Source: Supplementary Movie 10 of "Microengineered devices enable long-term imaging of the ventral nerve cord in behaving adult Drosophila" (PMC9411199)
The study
The authors build microfabricated implants and thoracic windows that push thoracic organs aside, so the nerve cord can be imaged by two-photon microscopy in behaving flies with the gut intact.

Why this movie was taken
It is the sucrose-only control (sucrose plus Amaranth dye) in a caffeine feeding experiment. A starved, implanted female is tethered over an air-supported ball, which is lowered during feeding from a glass needle. All neurons express GCaMP6f (calcium) and tdTomato (anatomical marker). Columns, left to right: before, during, right after and 25 min after feeding. Top row: side-view behaviour camera. Middle: ΔF/F of a coronal cross-section of the thoracic cervical connective, containing ascending and descending axons; colour scale 0–600%, blue low, red high. Bottom: motion-corrected raw images, apparently tdTomato red and GCaMP6f cyan (colours not confirmed). Imaging about 16 frames/s, behaviour 80 frames/s; playback speed not stated, no scale bar or running clock.

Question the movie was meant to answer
How do behaviour and neural activity in the connective compare across the four periods in a fly fed sucrose without caffeine?

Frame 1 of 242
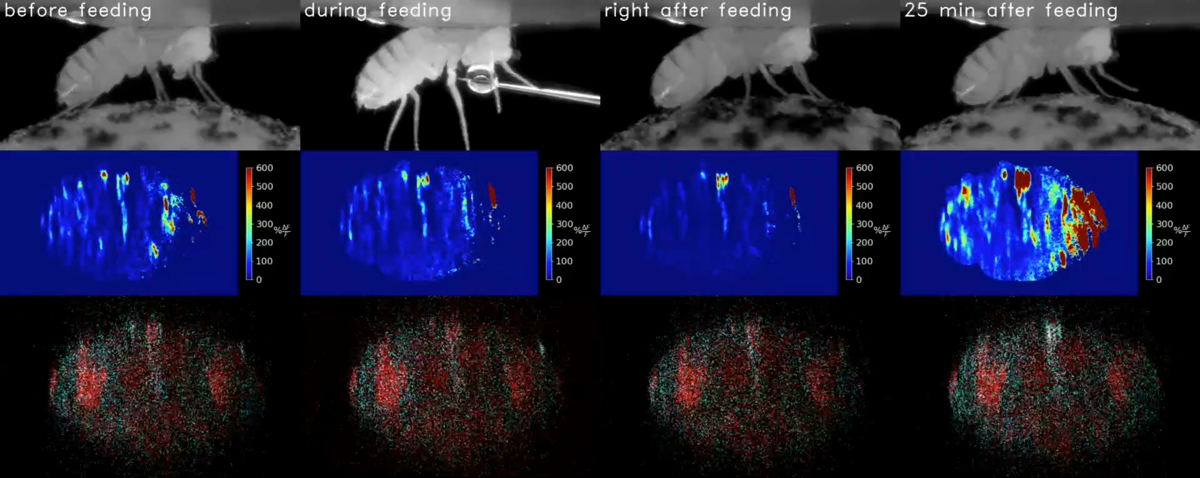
The cervical connective is the neck cable joining brain to ventral nerve cord: descending axons carry commands to leg, wing and abdominal circuits, while ascending axons report body state and ongoing behaviour to the brain. Spikes open voltage-gated calcium channels, so GCaMP6f brightens in active axons, while calcium-insensitive tdTomato marks their anatomy. Feeding adds taste, gut stretch and a slower rise in blood sugar, which in other work relieve hunger and reduce food-seeking locomotion. Here sucrose without caffeine tests how much a meal and elapsed time alone change this traffic.

At the start of the before and right-after recordings, the fly has its legs on the ball and only sparse axon groups are active. During feeding its legs hang free and the droplet sits by the mouthparts, though ingestion itself cannot be resolved. A small dorsal group near the midline is active in all four periods, so it tracks neither the meal nor ball contact alone. At 25 minutes, calcium is high across many axons, saturating along one lateral flank, while a foreleg reaches forward. This probably reflects a burst of movement or arousal rather than a lasting fed state; dim-baseline pixels or residual motion at that flank could exaggerate ΔF/F.

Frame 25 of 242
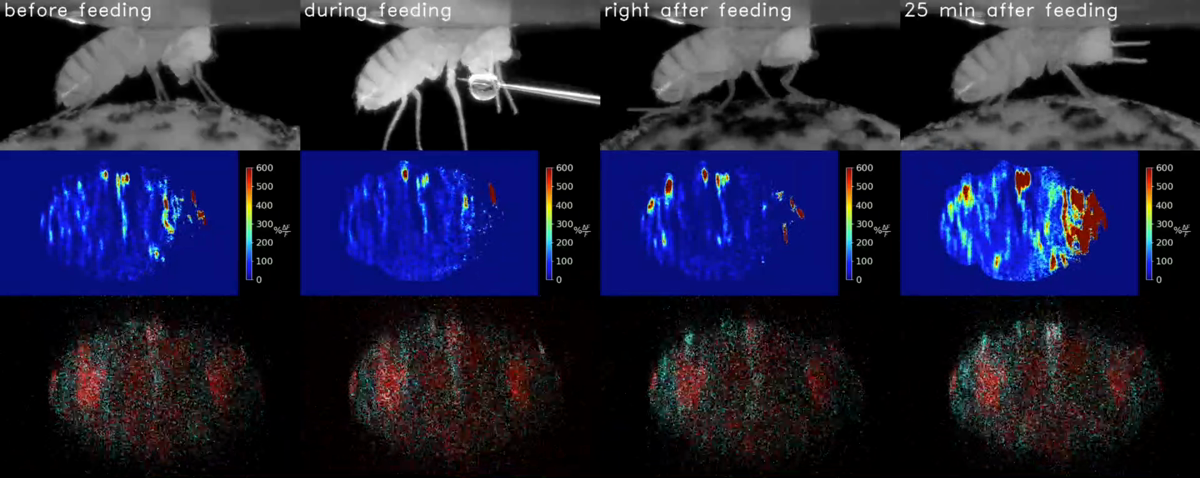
Right after feeding, the fly goes from standing to moving its legs, and discrete axon bundles are recruited in sequence. It lowers and retracts what looks like its proboscis, then its abdomen stretches and the tip bends down against the ball, and a small dorsal bundle beside the midline brightens. More lateral dorsal bundles on one side follow as a foreleg lifts and a hindleg sweeps backward, and GCaMP6f also rises there in the raw image, which argues against a ΔF/F artefact. The ΔF/F map is averaged over several frames on either side, so its apparent lead over leg movement is not evidence for a descending command: raw lateral GCaMP6f climbs only as the foreleg lifts. The small bundle's earlier rise may carry an abdominal or postural signal, and direction cannot be read from a cross-section.

During feeding, the fly presses its mouthparts onto the droplet, and the bundle in the same position strengthens while the legs hang, so it need not signal stepping. At 25 minutes, the fly lifts both forelegs in front of its head while the ball barely turns; widespread calcium persists and a ventral axon group brightens, fitting an active, perhaps grooming, state. Before feeding, posture and calcium barely change.

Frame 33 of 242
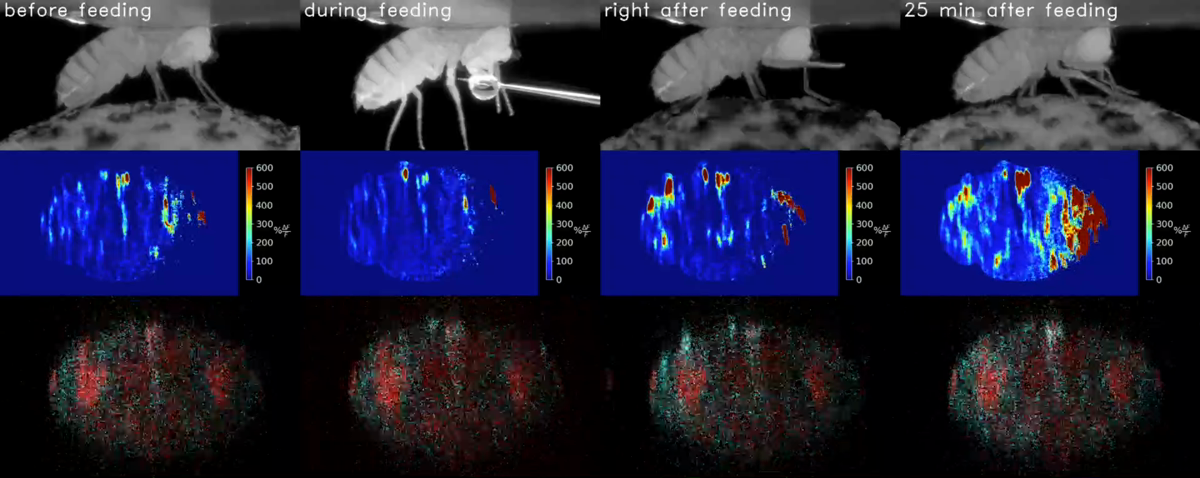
Right after feeding, the fly moves into repeated leg movements that look like walking. The legs gather beneath the thorax, a hindleg reaches back again, and a foreleg swings forward until it is held out level with the head, while the ball's surface pattern shifts beneath them. The lateral dorsal axon bundles stay saturated and broaden, and paired spots deeper beside the midline strengthen. This sustained calcium fits axons that carry a walking or arousal state, as many ascending neurons do in other work (PMC10076225), but slow GCaMP6f decay and the time-averaged ΔF/F map would merge step-by-step bursts. The opposite dorsolateral flank also brightens, so recruitment may be bilateral, but that dim edge remains vulnerable to ΔF/F inflation.

At 25 minutes, the forelegs come down, reach forward again and return to the ball while broad calcium persists, so it is not tied to one foreleg posture. Before and during feeding, the fly stays nearly still and activity remains sparse, with a slight fading of a paramedian bundle as the mouthparts stay on the droplet.

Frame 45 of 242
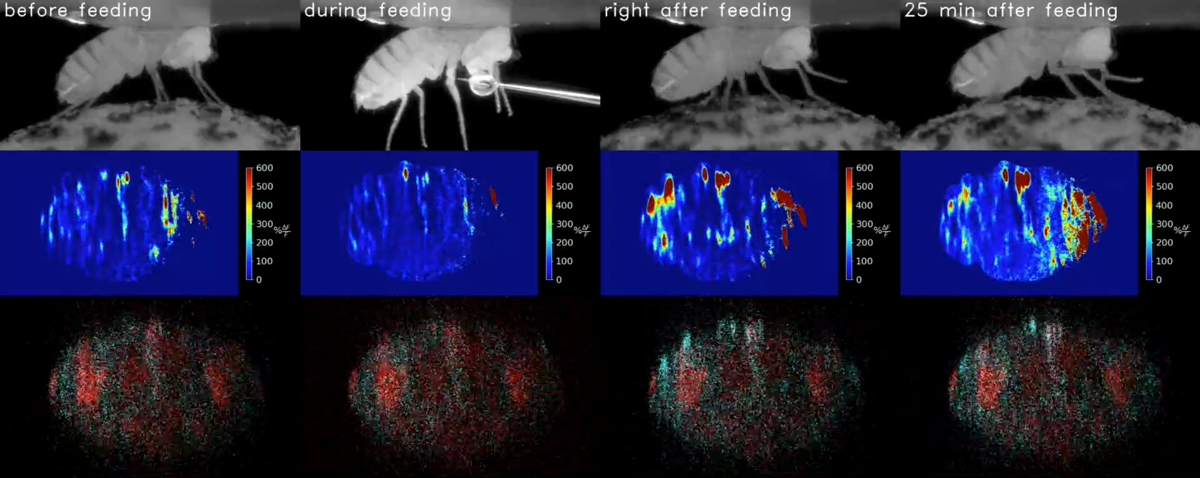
Right after feeding, the fly keeps walking over a turning ball, its legs in a new position in almost every frame, so single step cycles are not resolved. The dorsolateral bundles stay saturated and calcium spreads between them, while the deep midline pair strengthens further. This ties the signal to the walking bout; whether it also follows single swings cannot be told through saturation, slow GCaMP6f decay and a time-averaged ΔF/F map.

During feeding, the droplet begins to shrink under the fly's mouthparts, so the fly is drinking, with its legs hanging still. The paramedian bundles fade a little and no broad recruitment appears, so ingestion itself sends little visible traffic through this section of the connective.

At 25 minutes, the forelegs repeatedly reach forward and return to a ball that now turns, yet the broad calcium begins to break up. Many central axons dim, whereas the dorsal paramedian bundles remain high and the small one beside the midline also brightens in the raw GCaMP6f image. These populations are therefore probably controlled separately, although the speckled lateral flank may partly reflect tissue motion. Before feeding, little changes.

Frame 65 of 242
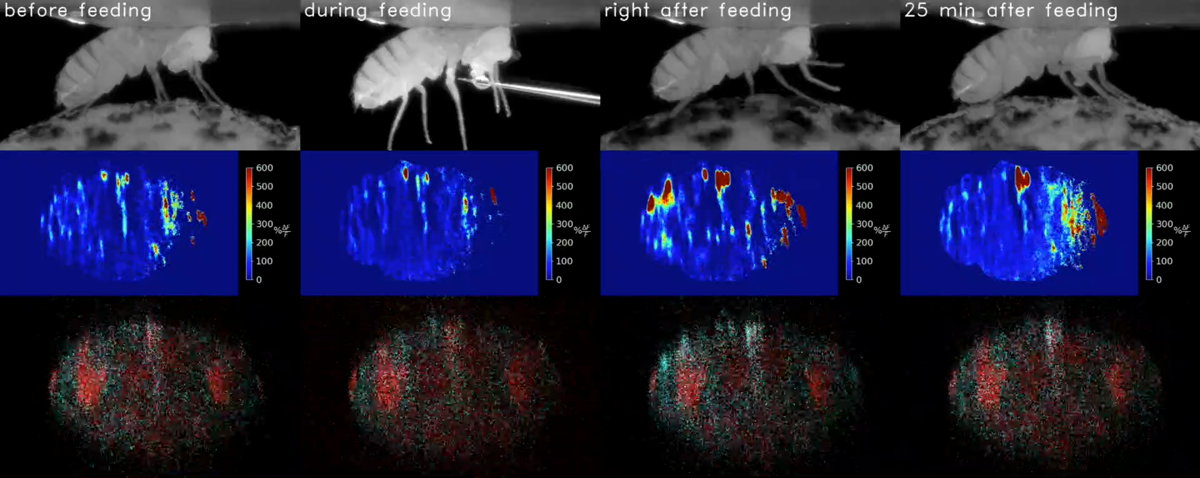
At 25 minutes, the fly stops moving its forelegs, sets them on the ball, stands and extends what looks like its proboscis, while connective activity subsides. Central, dorsolateral and ventral axons fade together; the small paramedian bundle drops out a little later, while the larger bundle, which straddles the midline, stays saturated. This supports the idea that the broad calcium belonged to a movement or arousal episode rather than a lasting fed state. Clearance of calcium and slow GCaMP6f decay probably stretch out the fall. The remaining bundle may carry a postural or longer-lasting signal, since it outlives the movement.

During feeding, the droplet shrinks to about two-thirds of its width under the mouthparts, clear evidence of ingestion, yet the legs hang still and most axons stay near their resting level. Only the larger paramedian bundle strengthens modestly, so drinking recruits no broad activity here.

Right after feeding, the fly keeps walking, and its dorsolateral and larger paramedian bundles remain near saturation. The deep midline pair and a deep spot below the dorsolateral bundles weaken, while a deep spot on the opposite side strengthens, so these populations do not simply encode walking, as I suggested earlier for the pair. Before feeding, little changes.

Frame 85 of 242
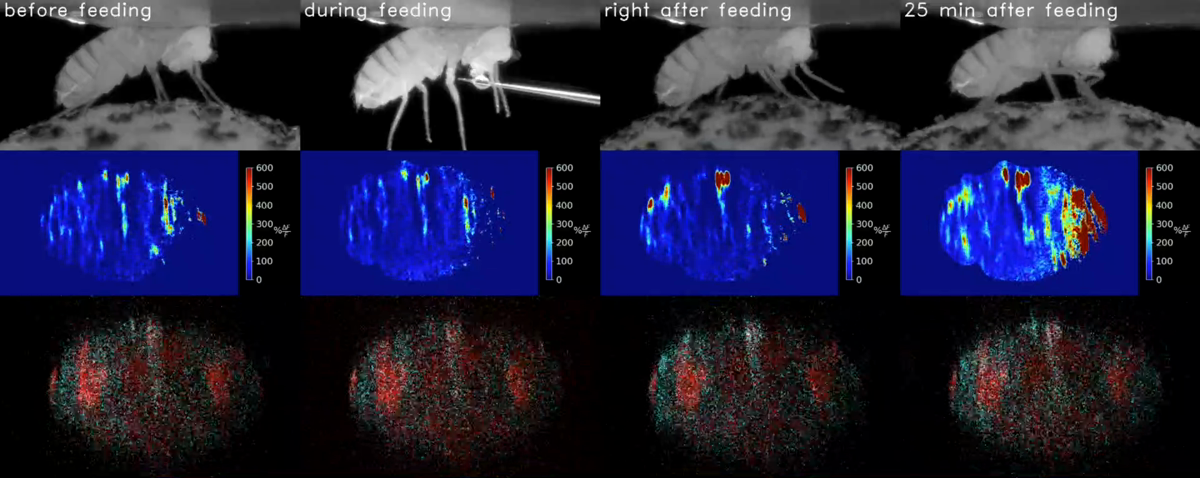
Right after feeding, the walking bout winds down and connective calcium falls with it. The small paramedian bundle fades first, while the fly is still stepping, then the ball nearly stops and the fly lowers its outstretched foreleg. The dorsolateral bundles shrink and the opposite flank breaks up, while the larger paramedian bundle stays saturated. The same bundle also outlived movement at 25 minutes, so it probably carries a slower postural or arousal signal, though saturation hides any partial decline.

At 25 minutes, the standing fly withdraws its proboscis and starts a new foreleg action. The vulnerable lateral flank brightens, then the fly folds both forelegs beneath its head as dorsolateral axons and the small paramedian bundle are recruited again. The posture suggests grooming, although rubbing is not resolved. This return supports episodic, movement-linked activity rather than a steady fed state.

During feeding, the droplet stops shrinking although the mouthparts stay on it, so drinking has probably paused or run out of accessible liquid. The small paramedian bundle fades while the larger one holds, with the legs still. Before feeding, little changes.

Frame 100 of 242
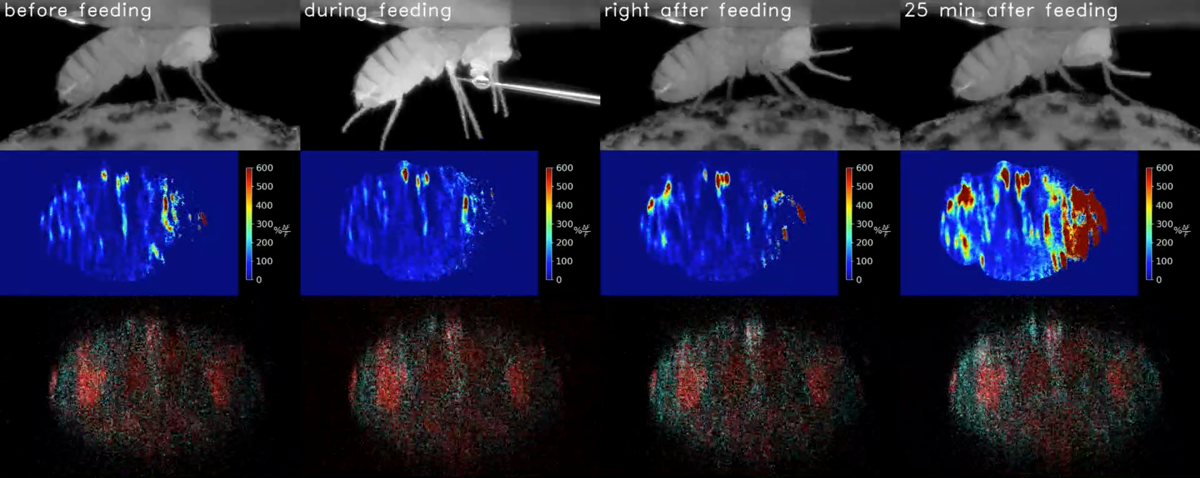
At 25 minutes, the fly unfolds its forelegs and reaches forward, then alternates raising one and lowering the other while the ball's pattern shifts. This looks more like stepping than continued grooming. The dorsolateral bundles climb to saturation and then hold across several foreleg positions, and GCaMP6f also rises dorsally in the raw image, again fitting a bout-level signal. Activity becomes broader than at the opening of this recording: the lateral, ventrolateral and paramedian axons exceed their first levels, while only the axons around the midline core stay a little below theirs. Broad recruitment can thus return after a quiet stand.

Right after feeding, the dorsolateral axons fade further while the fly stands, then partly recover, with the small paramedian bundle, as a foreleg lifts level with the head.

During feeding, the suspended legs swing for the first time, with a hindleg stretched back, although the mouthparts still touch the remaining droplet. The small paramedian bundle brightens; its ΔF/F climbs earlier because of time averaging, but the raw rise comes with or just after the swing, so it need not precede movement. The dorsolateral bundles stay dim despite this swing, so perhaps they need ground contact, load or a longer bout. Before feeding, the fly remains still and activity changes little.

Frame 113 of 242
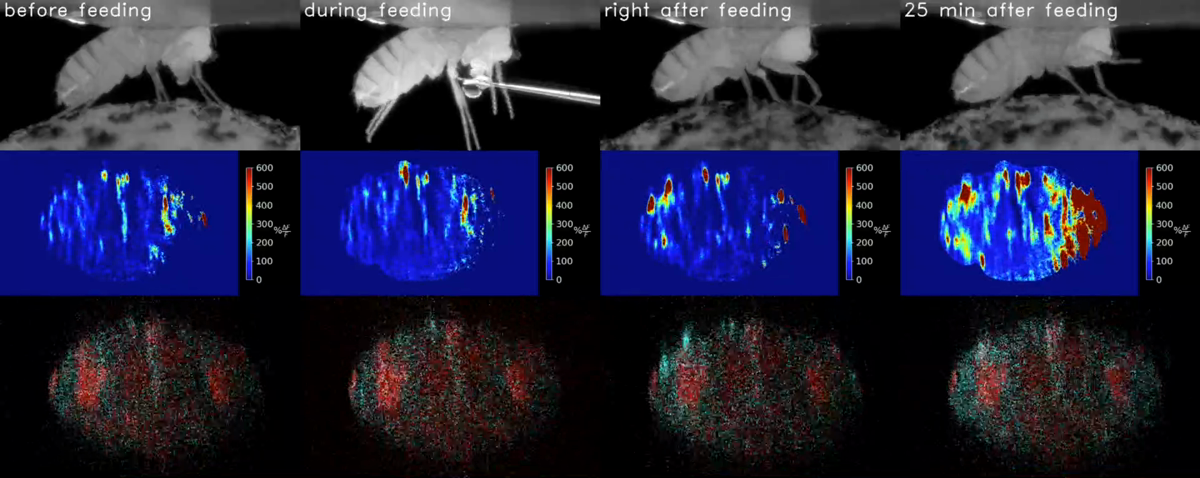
Right after feeding, the fly resumes vigorous leg movement, and two neighbouring paramedian populations now change in opposite directions. Both forelegs are held up at head level, then lowered and folded beneath the head, then returned toward the ball. The larger paramedian bundle falls out of saturation, while the smaller one climbs to saturation and the dorsolateral bundles recover, with raw GCaMP6f rising there too. My earlier reading of the larger bundle as a slow postural or arousal signal is therefore weakened: it drops as movement returns, so it may favour standing or a particular posture.

During feeding, a fresh droplet emerges from the needle beneath the mouthparts, and the smaller bundle saturates as the legs swing. In the raw image it rises with the swings and falls back once the legs hang still again. This axon group thus follows leg movement without ground contact and within a few frames, perhaps carrying a general drive to move, although the new sugar contact comes at the same time.

At 25 minutes, the fly keeps stepping, with both paramedian bundles saturated and dorsolateral calcium high, so the two are not always opposed. Before feeding, little changes.

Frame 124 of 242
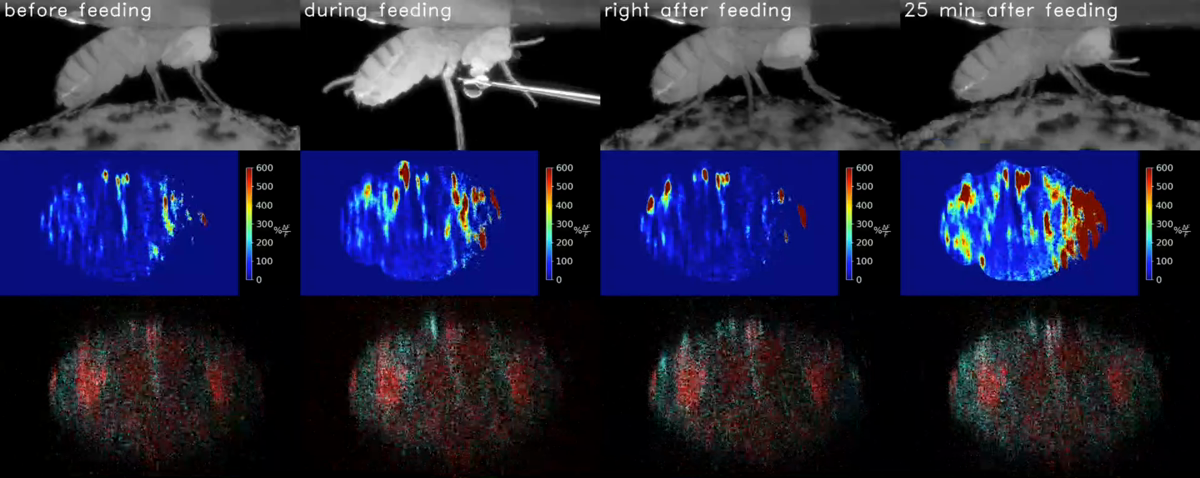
During feeding, the suspended fly breaks into vigorous whole-leg movement, and the connective shifts from a few active bundles to broad, bilateral recruitment. The hindlegs sweep up behind the abdomen and the forelegs reach forward, while the smaller paramedian bundle stays saturated. Axons on the vulnerable lateral flank brighten as the movement begins; dorsolateral and more medial axons on the opposite side then keep climbing after the hindlegs are already raised. This corrects my suggestion that dorsolateral axons need ground contact or load. The gradual rise fits ascending movement feedback or accumulating GCaMP6f signal under a sustained motor drive, and tissue motion may exaggerate the flank.

Right after feeding, the fly settles from stepping toward standing. Its dorsolateral bundles shrink while the larger paramedian bundle returns toward saturation, strengthening the idea that this bundle favours standing there. At 25 minutes, the forelegs keep lifting and lowering under high, sustained calcium. Before feeding, the fly stands with little change in activity.

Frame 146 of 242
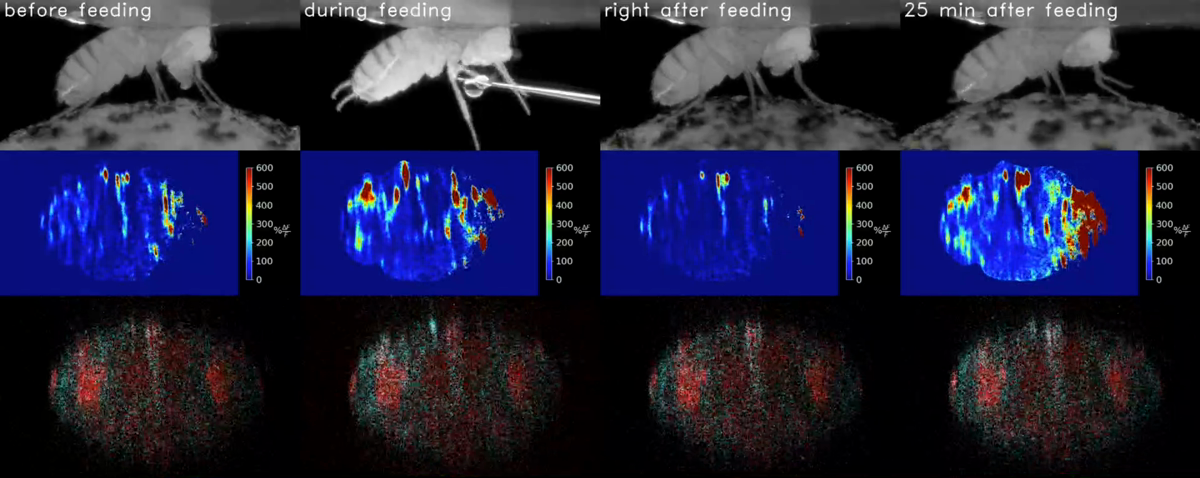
Right after feeding, the fly returns to standing, lets its proboscis protrude slightly, and the connective falls to its quietest state since the walking bout. The dorsolateral bundles fade almost to baseline, the smaller paramedian bundle weakens and the lateral flank contracts, while the larger paramedian bundle stays saturated. That again fits a standing-associated signal there. The decline is gradual, probably reflecting reduced firing plus calcium clearance and GCaMP6f decay.

During feeding, the fly withdraws its proboscis from the droplet and stops feeding while its suspended legs keep moving: the hindlegs rise, come down beneath the abdomen, then stretch back again. One dorsolateral bundle and a neighbouring medial one climb into saturation and hold after mouth contact ends, so they follow the leg bout and not the meal, and need no ground contact.

At 25 minutes, the forelegs continue to lift and land as the ball turns, yet the dorsolateral and deeper lateral axons dim while the larger paramedian bundle remains saturated. Lateral activity therefore does not simply track stepping; drive, gait vigour or sensory feedback may be declining. Before feeding, the fly stands still and activity stays within its earlier fluctuations.

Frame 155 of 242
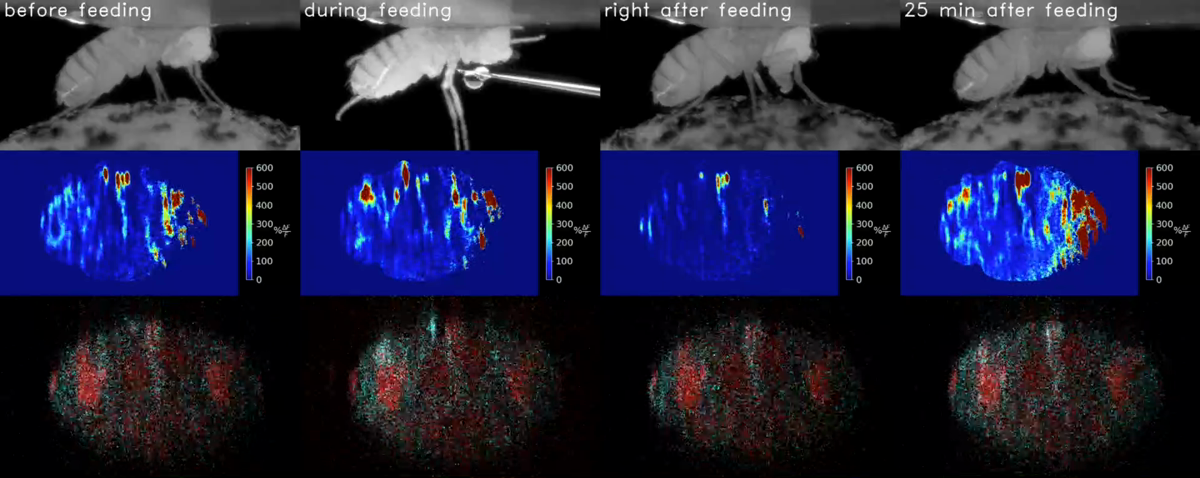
Right after feeding, the standing fly extends its proboscis fully and holds it below the head, yet the connective stays quiet. The smaller paramedian bundle fades, the larger one remains high but slightly reduced, and only small lateral spots strengthen. Proboscis motor neurons lie in the brain's subesophageal zone, so extension need not send a large command down the neck. In other work a few ascending neurons do track repeated extensions (PMC10076225), but so few axons could easily go unseen here.

During feeding, the mouth stays off the droplet while the suspended legs pass through several more positions, with the hindlegs stretching behind the abdomen and the forelegs lifting. The dorsolateral bundle and opposite flank contract modestly, so drive may be waning although movement continues.

At 25 minutes, stepping ends and the ball comes to rest as dorsolateral calcium declines further and the larger paramedian bundle stays saturated. Before feeding, the ΔF/F map strengthens in the larger paramedian and lateral bundles while the legs are still, but the raw image shows a clear rise only in the smaller paramedian bundle. Time averaging probably accounts for most of the rest; the small bundle may carry arousal or an unseen postural change.

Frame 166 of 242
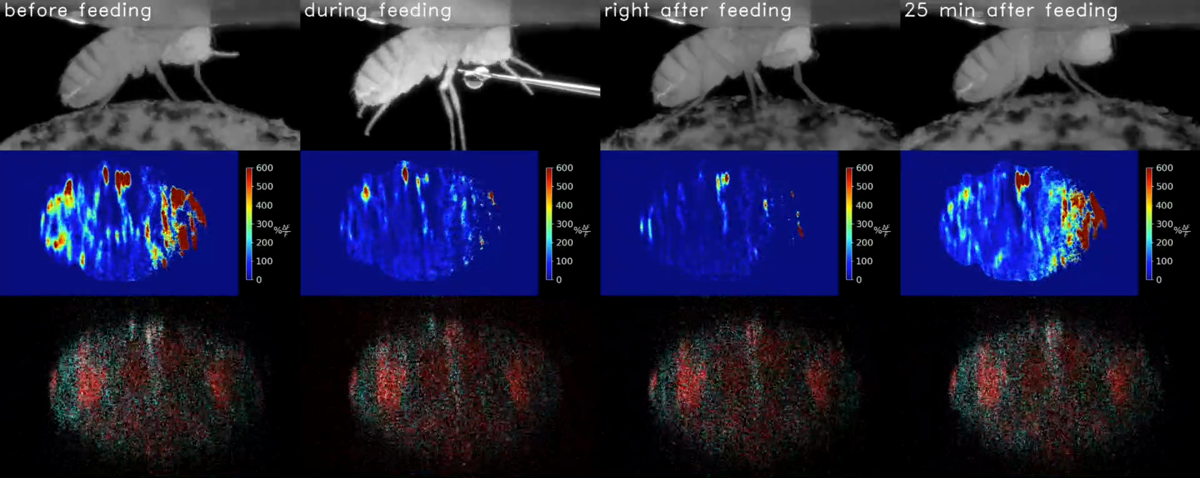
Before feeding, the fly finally breaks its long stillness and walks, and the connective shifts to broad, bilateral recruitment. The ball begins to turn under its legs, then a foreleg lifts and reaches forward to head level. Axons on both flanks climb, a dorsolateral bundle reaches saturation, and both paramedian bundles stay saturated. In the raw image the dorsolateral and ventrolateral axons rise together with the first steps, the larger paramedian bundle at most a couple of frames sooner; only the smaller paramedian bundle was already up. Most of this recruitment therefore starts with movement, within the resolution of GCaMP6f, and could be command or feedback. It also shows that the fly can produce this pattern without a meal.

During feeding, the reverse occurs: leg movement stops with the hindlegs lowered, and the dorsolateral bundle shrinks, the flank breaks up and the smaller paramedian bundle weakens, consistent with falling drive plus calcium clearance.

Right after feeding, the proboscis withdraws with almost no change in the connective. At 25 minutes, the fly stands on its other legs with the ball still and raises its forelegs to and above its head, a head-grooming-like posture, as lateral activity remains reduced.

